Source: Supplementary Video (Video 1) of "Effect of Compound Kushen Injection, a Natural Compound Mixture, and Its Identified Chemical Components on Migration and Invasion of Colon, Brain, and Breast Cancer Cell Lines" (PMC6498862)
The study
The authors test Compound Kushen Injection (CKI), a plant-derived traditional Chinese medicine, and its chemical fractions on cultured human cancer and non-cancerous cells, using wound closure, invasion, viability and gene expression assays.

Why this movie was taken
It is part of the live imaging of two-dimensional cell movement. MDA-MB-231 breast cancer cells were grown to a near-confluent layer, serum-starved in 2% serum with the mitotic inhibitor FUDR, and given a circular wound. Left panel (CKI): 2 mg/ml CKI. Right panel (Ctrl): control, called untreated in the caption and vehicle control in the text. Greyscale transmitted-light images; no fluorescent marker is described. The empty area is the cell-free wound. Scale bars 100 µm (printed upside down). The caption gives 10-min intervals for 20 h, but the file has 49 frames, so the time per frame is uncertain; no clock is printed.

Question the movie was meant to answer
How do cell movement and the wound area change over time in each panel, and do the panels differ?

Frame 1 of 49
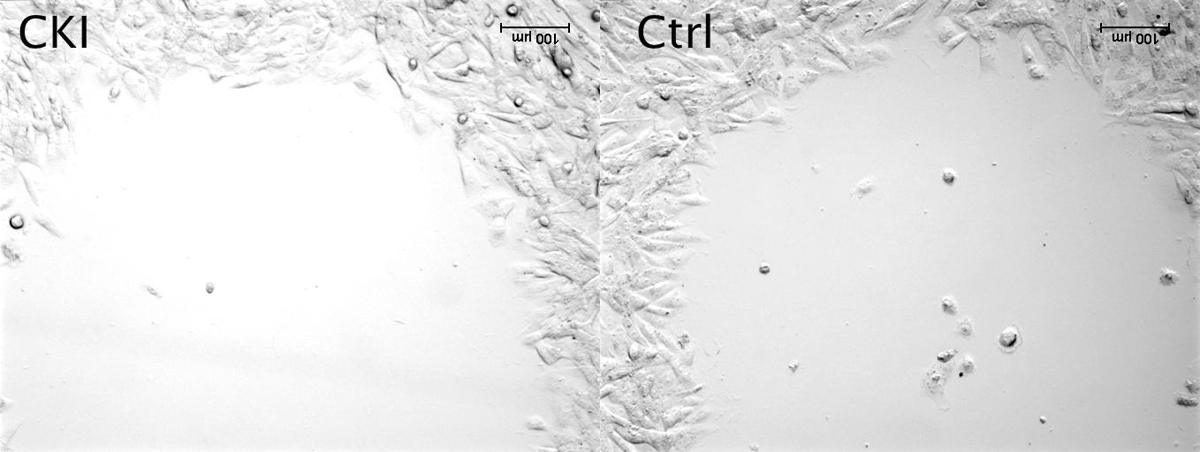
MDA-MB-231 cells come from a triple-negative breast cancer and are known from other work to be mesenchymal-like, with little E-cadherin, so they tend to crawl as loosely connected individuals rather than as a tight epithelial sheet. Each cell normally advances by polymerising actin into a front protrusion, gripping the substrate through integrins, and pulling its rear forward with myosin. Wounding gives border cells free space on one side, where contact no longer restrains protrusion. FUDR blocks thymidylate synthesis and so DNA replication, and low serum weakens growth signals, so closure should mainly report migration. The experiment asks whether CKI slows that migration.

Both wounds are still wide open, and only part of each circular margin lies in view. The surrounding layers are crowded with spindle-shaped and flattened, spread cells, and along the side margins many already point their long axes into the gap, suggesting that they are polarised, though movement cannot be judged from one frame. A few rounded cells sit on the CKI layer, but most cells remain spread, so there is no widespread detachment yet. The control gap holds several rounded or loosely attached cells, probably left from wounding. The bright CKI background could hide thin lamellipodia.

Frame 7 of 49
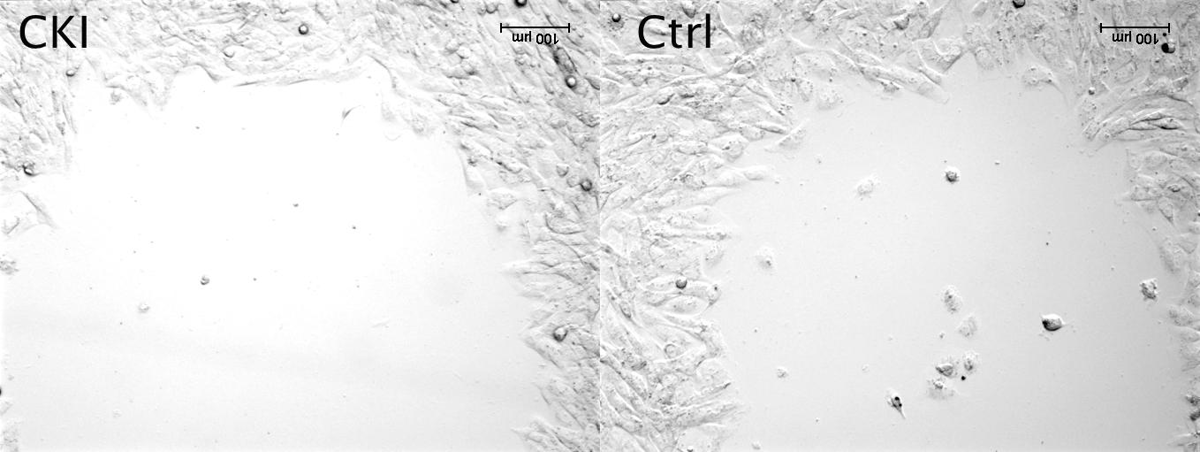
The control border cells are now crawling into the wound. The front has advanced by roughly 20 to 60 µm along the side margins and has begun to fill the upper corners, so about a fifth of the visible gap is already gone. Elongated cells lead with the cells behind them following closely, so the front moves as a crowded stream rather than scattering, probably because neighbours block protrusion everywhere except toward free space.

The isolated control cells show what happens without that bias. One extends a thin lamella around itself, elongates with protrusions at both ends, rounds up, then protrudes again, ending about 65 µm away after a wandering path. Its front-rear polarity seems unstable. Another appears in the gap, probably settling from the medium, and elongates, so not all the loose cells are inert wounding remnants.

CKI-treated cells stay spread and some change shape, but their border gains only small local extensions, mainly along the top, and the visible gap has hardly shrunk. The two gaps began at similar visible size, so that does not explain the difference. This early lag without mass rounding fits impaired net migration better than widespread death.

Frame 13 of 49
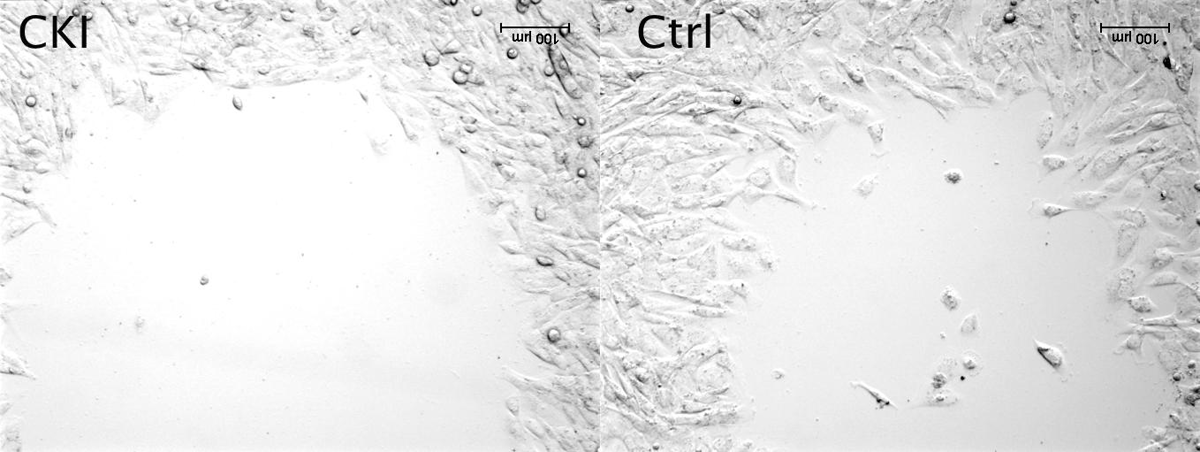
The control wound keeps narrowing as border cells migrate inward, fastest at the two upper shoulders, where leading tips gain up to about 120 µm. Much of the right margin gains roughly 30 to 60 µm, while the lower-left edge barely moves. The front is also loosening: one cell leaves the right margin and travels ahead with a thin tail, and another drops from the top margin into the gap, as expected of weakly adherent mesenchymal cells. The right margin absorbs a loose cell that had spread nearby. By contrast, the most active isolated cell repeatedly elongates and shortens while shifting only about 50 µm overall, so motility without stable polarity gives less displacement than the crowded front achieves.

CKI-treated cells extend only modestly, mainly along the right margin. More rounded cells now sit on the upper-right layer, so reduced adhesion or early toxicity deserves more weight than I gave it. Yet one rounds and then elongates again, and a control cell also flattens, so rounding alone does not mean death. Most treated cells remain spread, still favouring impaired migration as the main cause.

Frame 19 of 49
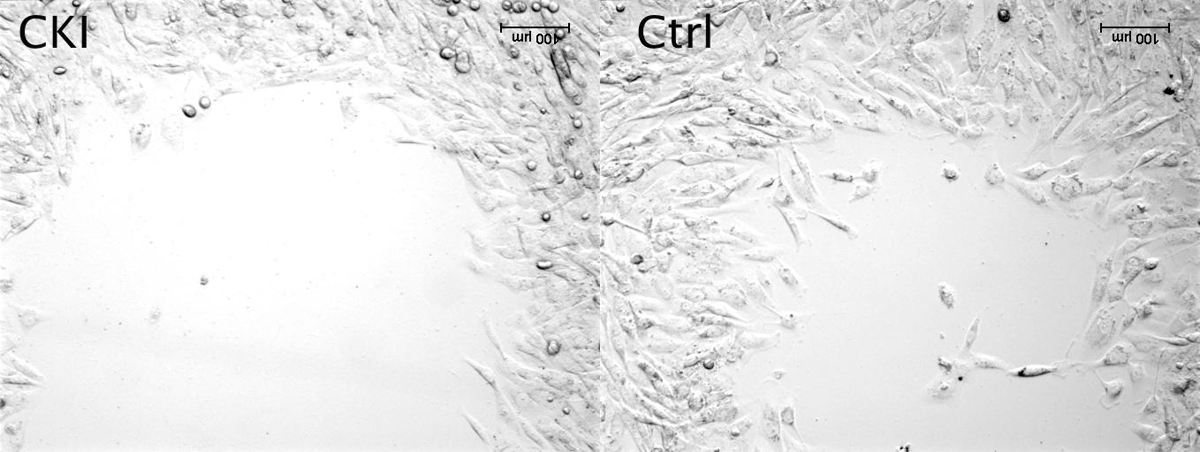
The control front is now advancing through individual breakout as well as crowded streaming. Slender cells split away at the upper-left shoulder, while others crawl from the upper-right margin in a loose file, so the top of the gap narrows from both sides. Even the slow lower-left edge now sends cells forward. The dark isolated cell elongates and meets a cell coming from the right margin, then stretches between the margin and the central cluster. These contacts look like transient bridges, perhaps helping to orient cells. Another loose cell rounds up yet shifts toward the lower edge, by crawling or drift.

CKI-treated cells are slower but clearly motile: spindle cells push roughly 30–60 µm inward from parts of the right margin, and one detached cell changes shape while travelling back to the top border. This weakens any idea of complete arrest. Two rounded cells now paired at the top margin arrived separately, so they are not division daughters; persistent rounding elsewhere keeps weakened adhesion or toxicity possible.

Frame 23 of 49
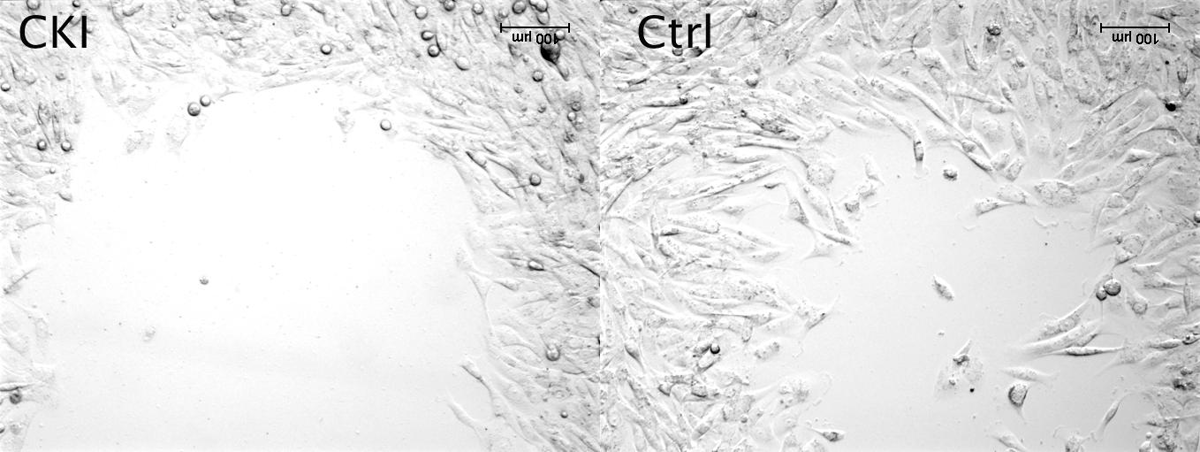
The control cells are closing the upper wound by coordinated streaming. Border cells along the top and upper left align in long, curved files and advance by up to roughly 60 µm. They catch up with the loose file from the upper-right margin and close on the upper-left breakaway cells, which stay ahead but gain less than about 50 µm. Those scouts are therefore not fast leaders, and crowding behind probably helps hold each follower's polarity forward.

The bridge to the central cluster breaks. The dark cell lets go, rounds up and drops slightly toward the lower edge, while spindle cells from the right margin keep pointing inward. The bridge was transient, and its guiding role remains unproven. At that margin a cell rounds, then two rounded cells sit side by side. This could be a division by a cell already past S phase when FUDR acted, or simply two neighbours rounding.

Under CKI, the right border extends only locally. A leading spindle cell at its upper end retracts and rounds, a dark cell in the layer contracts, and new rounded cells appear on the left. Failing adhesion, perhaps early toxicity, now seems a likelier contributor to slow closure, although most cells remain spread.

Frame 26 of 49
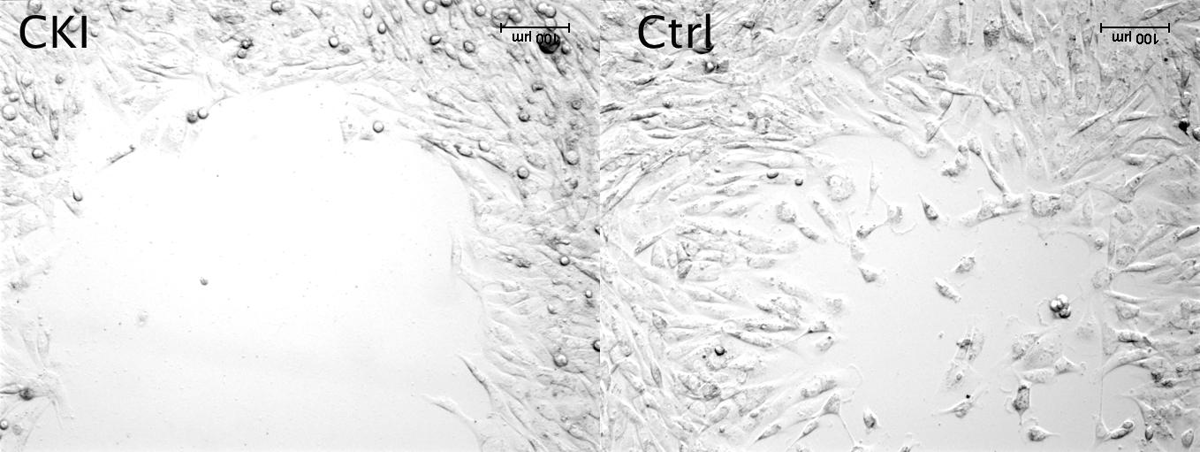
The control front is shifting from streaming toward dispersal, while two of its rounded border cells bleb and shift into the gap. The long files at the upper left break into shorter, separated cells inside the gap. The inward-pointing spindles at the right margin also leave: one is briefly tied to its neighbour by a thin strand, probably a retraction fibre, and then the cells sit apart as broader, less polarised bodies. Dispersal occupies the wound without moving the continuous edge much.

The rounded pair at the right margin swells into a cluster of bright lobes, then compacts and shifts roughly 70 µm into the gap. Such blebbing, in which myosin contraction forces membrane outward, can accompany a late or difficult division as well as apoptosis. The thin lamella still visible beside the cluster suggests that it keeps some attachment, so death is not established. FUDR could contribute, and rounding is clearly not specific to CKI. The dark cell re-elongates and shortens, so it remains alive.

Under CKI, a lower-right spindle reaches inward roughly 40 µm, but the wound stays wide. More cells round on the upper layer, keeping reduced adhesion or toxicity plausible.

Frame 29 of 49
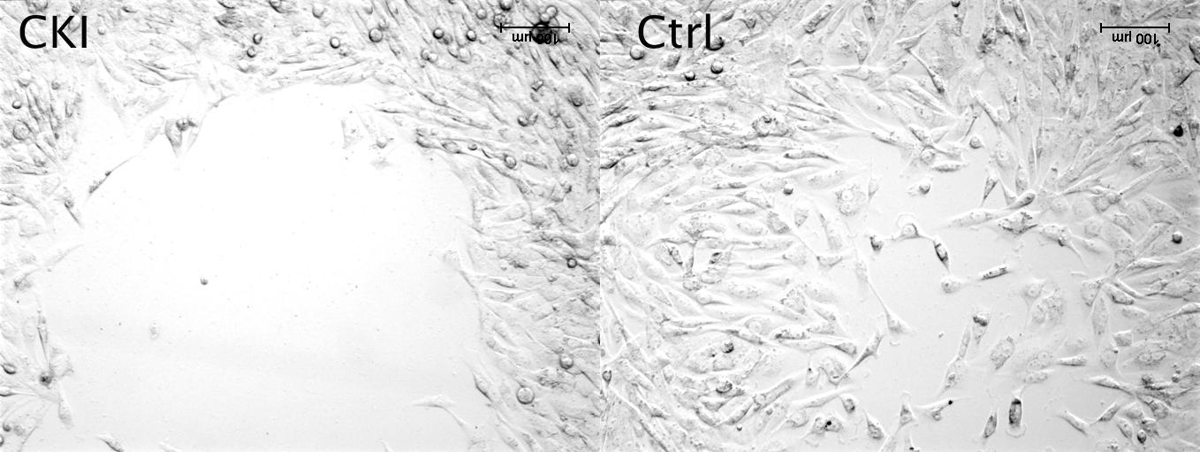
The control cells are now closing the wound by crossing it as a loose, linked network. One cell from the left side travels roughly 80 µm through the gap with a long tail strung out behind it, so its front is outrunning rear release. A scout from the top of the gap rounds up, shifts downward, then elongates to touch cells on both sides, forming a short chain joined by thin processes. This recalls the earlier bridge, and the contacts may prove equally temporary.

The bright, lobed cells at the right margin regrow a lamella and flatten into what look like two cells. They survived, so blebbing during a late division or reversible rounding fits better than apoptosis, although the division itself is not resolved.

Under CKI, one member of the rounded pair at the top margin flattens, while its darker partner stays compact and only sends out short processes. The rounded leader at the upper right also re-spreads and reaches about 50 µm into the wound, and a nearby spindle slips along the left margin. Some treated rounding is therefore reversible, weakening the case for toxicity in those cells. Yet regained adhesion does not bring the layer behind it forward, and the wound remains wide.

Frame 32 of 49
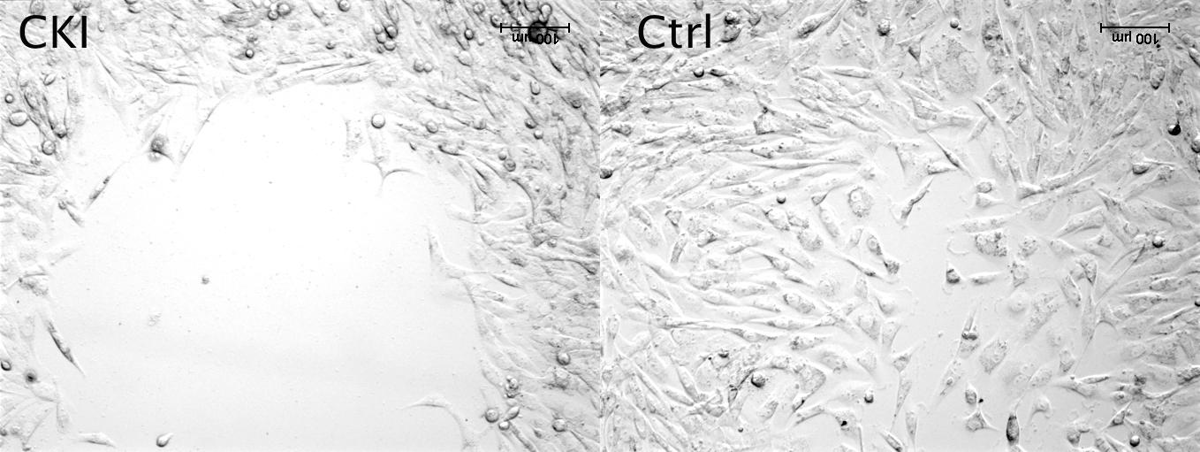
The control cells are consolidating their hold on the wound: followers from the left catch up with the scouts, leaving a narrowing channel. The long-tailed cell drags in its rear within one frame and is then overtaken by neighbours, so its stretched shape was delayed rear release, probably corrected by myosin contraction and adhesion turnover. The chain proves temporary, as suspected. It breaks between its middle and right-hand cells; the left-hand members join the advancing border, while the dark one lengthens, moves roughly 35–40 µm down the gap and shortens beside a spindle cell. The central pair barely shifts, so much of the remaining space is being filled around it.

CKI-treated cells still probe the gap without populating it. A cell at the upper right throws out curved protrusions and spindles lengthen along both sides, but the wound stays wide. The darker member of the top-margin pair stays a compact body and shifts about 50 µm away from the top border, with a thin process toward the left-margin spindle; that contact may be helping to pull it. New round cells near the edge keep weakened attachment plausible, without showing death.

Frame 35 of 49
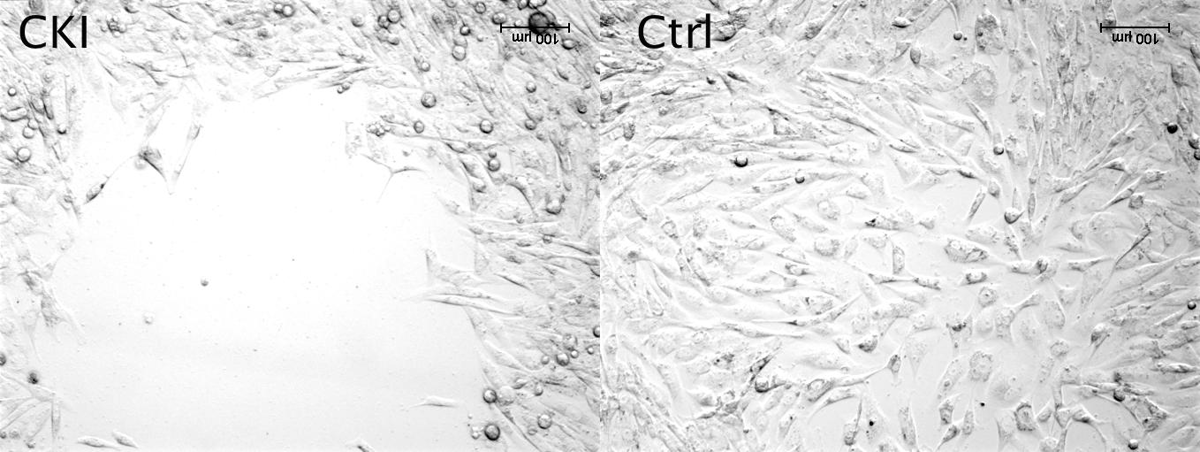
The control cells are now joining across the wound, turning its last open channel into small, separate spaces. Followers from the left reach the central granular cells and the right-hand population, mostly settling beside them rather than piling on top. That suggests contact is restraining further protrusion, although sheer lack of space could do the same. The compact dark cell near the centre first stretches into a spindle pointing across the channel, then shortens with little net travel. Lower down, another cell trails a thin process as it closes in on its neighbours. A few cells round up near the upper junction, so rounding still occurs without CKI.

Under CKI, a smooth rounded cell at the upper-right edge abruptly breaks into a cluster of small bright lobes, and a border cell at the lower right rounds and sheds similar lobes. Death or a failing division could both look like this so far. Right-margin spindles still extend inward by tens of micrometres, and at the lower right the curved cell loses its tail and separates from the layer, through working rear release or weak grip. But a left-margin spindle draws back into the border, and the gap barely shrinks. Protrusion and detachment continue without shared advance.

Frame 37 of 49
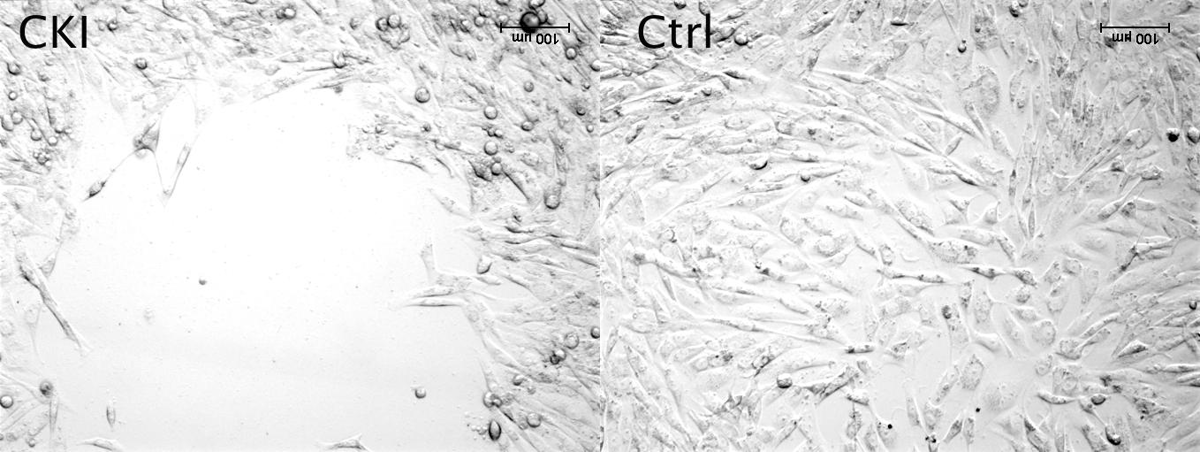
The control cells are now mostly rearranging within the space they have already won, which closes the upper openings while the lower ones persist. A cell near the centre changes from a compact body with several protrusions into a long bipolar spindle pointing toward the lower right. Beside it, neighbours align end to end across a former gap. A dark cell drops its link to the left-hand cells, rounds, and moves up toward the central group. Its departure briefly enlarges the lower gap, so closure depends on contacts that can still reverse.

CKI-treated cells now show what looks like death in at least one cell: the lobed cluster at the upper-right edge scatters into small granules over its neighbours instead of re-spreading, as apoptotic fragments would. Border cells remain active without holding new ground. Left-margin spindles lengthen into the wound, but the upper-right protrusions withdraw. The detached cell at the lower right thins, then rounds about 30 µm away, so its grip is weak. At the lower left, by contrast, a cell rounds and then re-elongates, showing that rounding can be reversible.

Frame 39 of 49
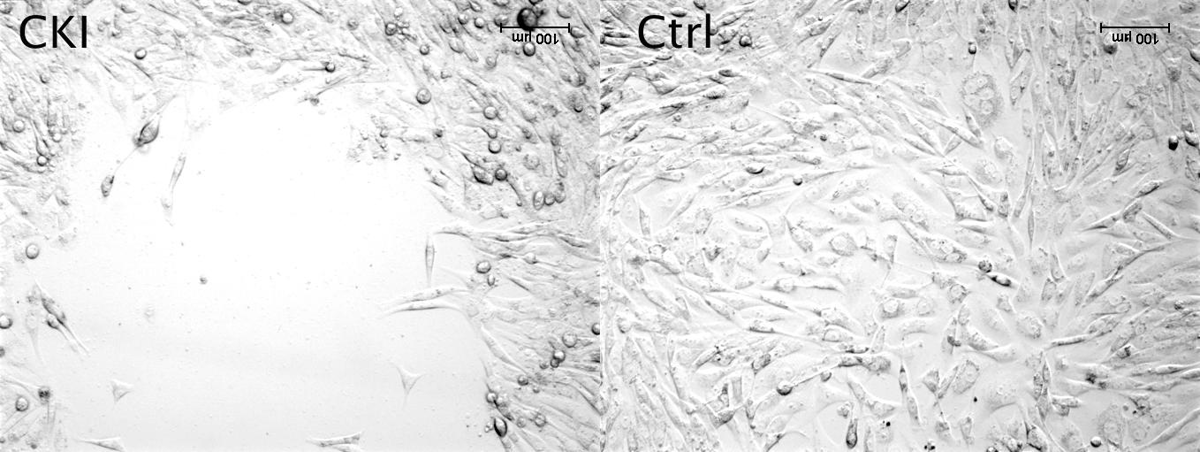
The control cells are now relaxing from directed crawling into spreading and local reshuffling, as expected once neighbours surround them and little free edge remains. The end-to-end alignment near the centre breaks up: its left-hand member pulls into an angular body with a thin trailing process, and two darker, compact cells end up side by side farther right. Many central cells look broader and flatter, with nuclei easier to see. In the lower gap, a narrow spindle lengthens between neighbours, dividing the space without sealing it.

Under CKI, the detached lower-right cell re-spreads from a sphere into a thin, three-pointed cell. Its rounding was therefore reversible, so weak adhesion was temporary there. A small lower-left cell also becomes triangular. Two right-margin spindles lying side by side creep roughly 10–20 µm farther inward, and a third cell above them pulls off the margin as a separate spindle. But the upper-left pair shortens and rounds while linked by a strand, and the left-margin spindle draws in its rear with little frontal gain. Treated cells can still attach and protrude; what they lack is shared, sustained advance.

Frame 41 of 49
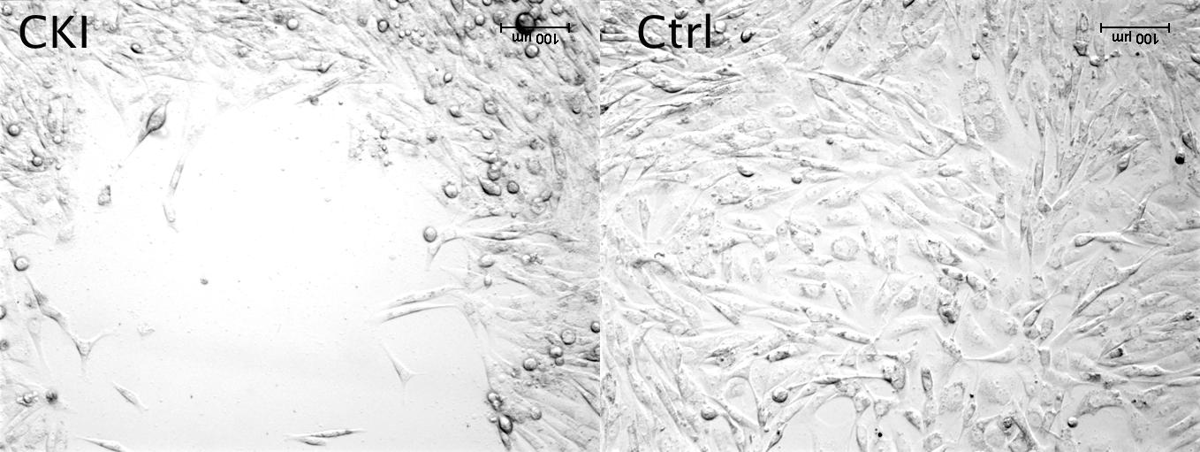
The control cells keep trading places inside an almost filled wound, so little new ground is gained. The two compact dark cells I left side by side near the centre seem to separate and wedge among broader neighbours, probably by squeezing along the contacts between them. In the lower gap, the narrow spindle that divided the space does not hold its position; a shorter, thicker cell stands nearby, and openings persist. A rounded cell to its left stays tethered by a long thin process to a cell that broadens at the gap edge, suggesting that strong adhesion at the ends resists contraction.

Under CKI, a lower-left border cell advances roughly 40–50 µm and branches into three points while still tied to the layer. The small detached cell below it changes from a triangle into a spindle, and the lower-right one keeps three points but stretches one long arm, so both can repolarise. The upper-left pair stays joined by its thin strand. Rounded cells meet different fates: one on the lower-left layer breaks into small lobes, while one at the upper right flattens into two separate angular bodies, perhaps a late division. A rounded cell also appears where a right-margin spindle had stood, through either retraction or a new arrival. The wound remains wide.

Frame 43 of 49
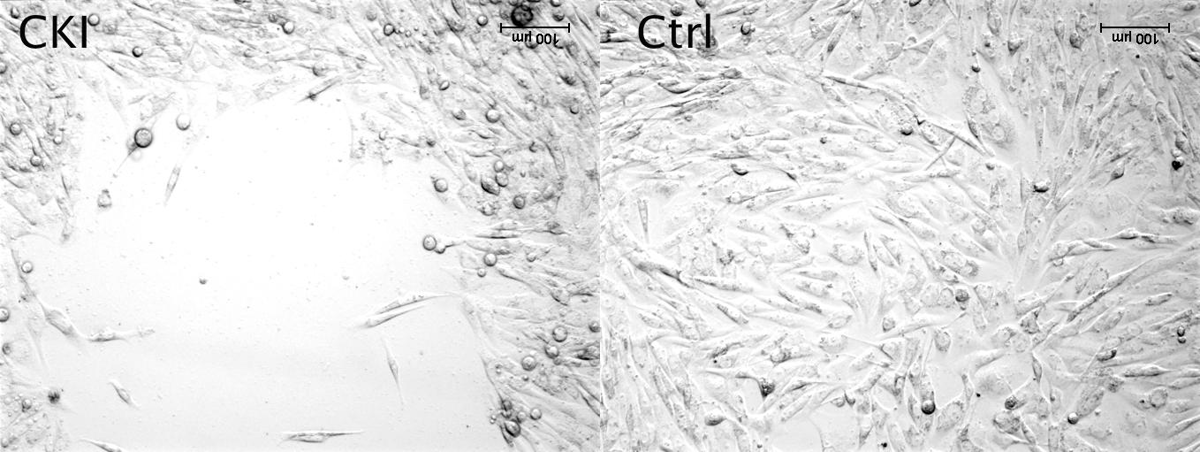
Under CKI, border cells both lose and gain ground. The dark spindle at the upper left contracts into a large smooth sphere about 30 µm across, with a paler body beneath it and a thin process toward the small cell below. Rounding for division, membrane swelling or a second cell on top could explain the sphere. Another round cell appears beside it, and one at the right margin contracts while tethered to the layer. Adhesion is not failing everywhere: the leading right-margin spindle carries its body about 40 µm inward while its rear thins, the three-pointed lower-left cell swings into a bipolar shape aimed into the wound and shifts about 30 µm, and the lower-right cell thins into a spindle. Neighbours do not follow, so the wound stays wide.

Control cells keep rearranging within a nearly full space. The central dark pair reshuffles, one member probably flattening as a neighbour rounds. The thick cell in the lower gap contracts into a sphere, shifting about 35 µm downward, while neighbours narrow but do not seal the openings. The long tether also separates from its rounded cell, so that link was temporary.

